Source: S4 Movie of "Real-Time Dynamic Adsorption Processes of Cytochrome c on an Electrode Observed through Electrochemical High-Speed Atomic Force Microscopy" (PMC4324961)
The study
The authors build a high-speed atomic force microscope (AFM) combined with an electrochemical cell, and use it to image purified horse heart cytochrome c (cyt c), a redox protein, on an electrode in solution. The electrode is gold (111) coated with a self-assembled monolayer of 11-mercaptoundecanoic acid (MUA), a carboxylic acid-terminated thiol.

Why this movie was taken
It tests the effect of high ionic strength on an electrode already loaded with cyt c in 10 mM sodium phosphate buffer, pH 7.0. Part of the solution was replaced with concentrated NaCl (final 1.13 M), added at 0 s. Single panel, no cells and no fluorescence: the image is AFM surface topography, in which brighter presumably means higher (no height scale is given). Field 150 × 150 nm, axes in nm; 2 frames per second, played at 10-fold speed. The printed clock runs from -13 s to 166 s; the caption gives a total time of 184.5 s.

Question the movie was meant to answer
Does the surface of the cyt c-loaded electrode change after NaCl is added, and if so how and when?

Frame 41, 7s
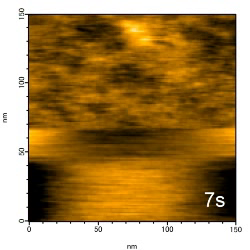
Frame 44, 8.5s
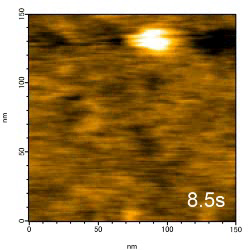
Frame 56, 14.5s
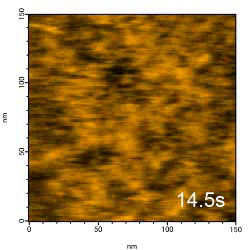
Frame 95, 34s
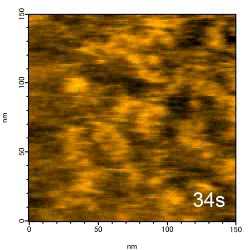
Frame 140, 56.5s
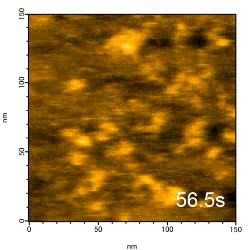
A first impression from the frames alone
The layer becomes restless before it thins: clear loss lags the salt by about 20 s and then takes tens of seconds. Seen: mottled relief fills the field at 8-21 s, but successive scans resemble each other less than before the salt. Low areas then widen from about 24 s, and islands remain by 56.5 s. Known: charge screening itself is nearly instantaneous once ions arrive. Inference: molecules may first loosen, rotate or hop while several lysine contacts still hold them, and leave only when all contacts break together or when neighbours have gone. Slow mixing, rebinding, tip sweeping or a settling tip could produce the same order.

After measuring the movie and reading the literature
Protein layer thins gradually; early restlessness not shown
In one movie, a cytochrome c layer thins over tens of seconds after salt is added, but neighbouring scans are no less alike than before the salt, so a "restless first, then leaving" stage is not shown.

Cytochrome c sits on acid-coated gold as a crowded monolayer held by charge, and strong salt should release it. The first reader proposed two stages: the layer grows restless, with successive scans less alike than before salt, and only about 20 s later thins. The tests that would settle this, a mock addition, a salt tracer and a repeat, do not exist here: there is one salt addition in one field.

The thinning is real. The field is filled with mottled relief at 8-21 s, low ground then widens, and islands remain by 56.5 s. Height skewness, positive when peaks stand on a flat floor, goes from about zero to 0.23 at 24 s and 0.93 by 58 s.

The restlessness as stated is not there. Neighbouring scans correlate at a median of 0.417 before salt and 0.449 in the first ten usable pairs after it; only 4 of 26 early post-salt pairs fall below the pre-salt median, and correlation then climbs above 0.8. The full layer was already poorly reproducible before salt.

One result points the other way. Across 2.5-3.5 s, 4 of 5 windows starting 8.5-12.5 s keep less of their correlation (0.46-0.56) than any pre-salt window (0.57-0.73). The windows overlap, the tile intervals overlap, and those seconds follow an interruption without topography, with streaked first images. During adsorption in low salt the same measure dips only to 0.71-0.79 while the surface is filling, so changing coverage gives the direction but not the size. Injection onto bare gold recovers within about 4 s, but it was a much smaller addition on another surface.

The 20 s lag depends on the measure. Skewness turns up at about 16 s in some fits; dark fraction and relief rise from the first usable frame with no supported plateau. A random layer roughens as it empties toward half coverage, as the authors argue for adsorption and a toy model agrees. Early roughening is therefore better read as loss already under way. When salt reached the surface is unknown.

The paper says desorption is immediate, yet Fig 4A shows a filled field at 24 s and Fig 4B plots roughness rising before it falls. The real part is therefore already in print, though undiscussed. That salt makes cyt c mobile on electrodes before it desorbs was proposed from photocurrents across salt levels (PMC9945312), not imaged. A mobile stage here remains possible, at roughly one in eight.

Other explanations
1. Tip and feedback recovery after injection (about 50% as a contributor to the first 5 s). For: no topography at about 0.5-7 s, streaks at 7.5-9 s, low gradient, bright object fading at 13-14 s. Against: S2's first injection disturbs one sampled frame (1 s) and correlation is back at 0.76 between 3 and 5 s; its second injection at 126 s shows no drop (0.67-0.78). But S2 added 1-2 uL, not a 20 uL swap, on a different surface, so it is a weak mock. Does not explain thinning to 60 s.

2. Slow salt mixing (about 40% as a contributor). For: 20 uL was swapped by hand for 4 M NaCl. Against: no tracer; untested.

3. Loosening or hopping before release (about 15%). For: the longer-lag deficit, not matched in size by S1. Against: one event, few independent windows, overlapping intervals, no neighbour-scan drop, same seconds as tip recovery, loss not excluded at that time.

4. Tip removal or dragging (about 20% as a contributor). For: the bright object is lost early. Against: late islands persist over 60 s. No force series.

5. Slow multivalent release or rebinding: compatible with tens of seconds; molecules are not resolved, so untested.

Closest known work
PMC4324961 (source, opened): same movie; desorption over tens of seconds shown and RMS plotted. No scan-to-scan similarity analysis.

PMC9945312 (nearest outside paper; opened, passages): horse heart cyt c on electrodes, some with a negative monolayer. Proposes that ionic strength raises cyt c mobility on the electrode (photocurrent optimum 70 mM) and that cyt c desorbs at 120 mM. Same idea, but across salt levels and inferred from photocurrent; no imaging, no time course after a salt jump.

PMC12123461 (opened, passages): HS-AFM of peptide arrays desorbing after water exchange, with intermittent release and gaps that pause then widen. Different molecule, ordered lattice, different trigger.

PMC3973338 (abstract only): partial dissociation of multi-contact proteins from DNA; a general precedent.

Left as new: only an unproven, weak longer-lag deficit in the first seconds of imaging after salt.

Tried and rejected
A check seemed to show faster decay after salt (lag-8 correlation 0.20 against 0.32) but used one pre-salt segment. A check gave the other pre-salt segment an even faster decay, which was drift beyond the search range. With chained drift the difference shrank but did not vanish.

My first S1 comparison (no chained drift, ratio 0.67-0.79) looked like a match; under the same metric as the main movie it is only 0.71-0.79, so I withdrew the claim that coverage change alone reproduces the effect.

Time labels printed in a check for S2 were wrong (kept frames are 2 s apart); corrected in a check. A skewness knee at 16 s with BIC gain 6.8 depends on fit range.

The colour scale is uncalibrated, so no heights. Tile bootstraps use five tiles with overlapping frames. Literature searches found no imaging study of cyt c mobility after a salt jump; they cover only openly licensed titles and abstracts.

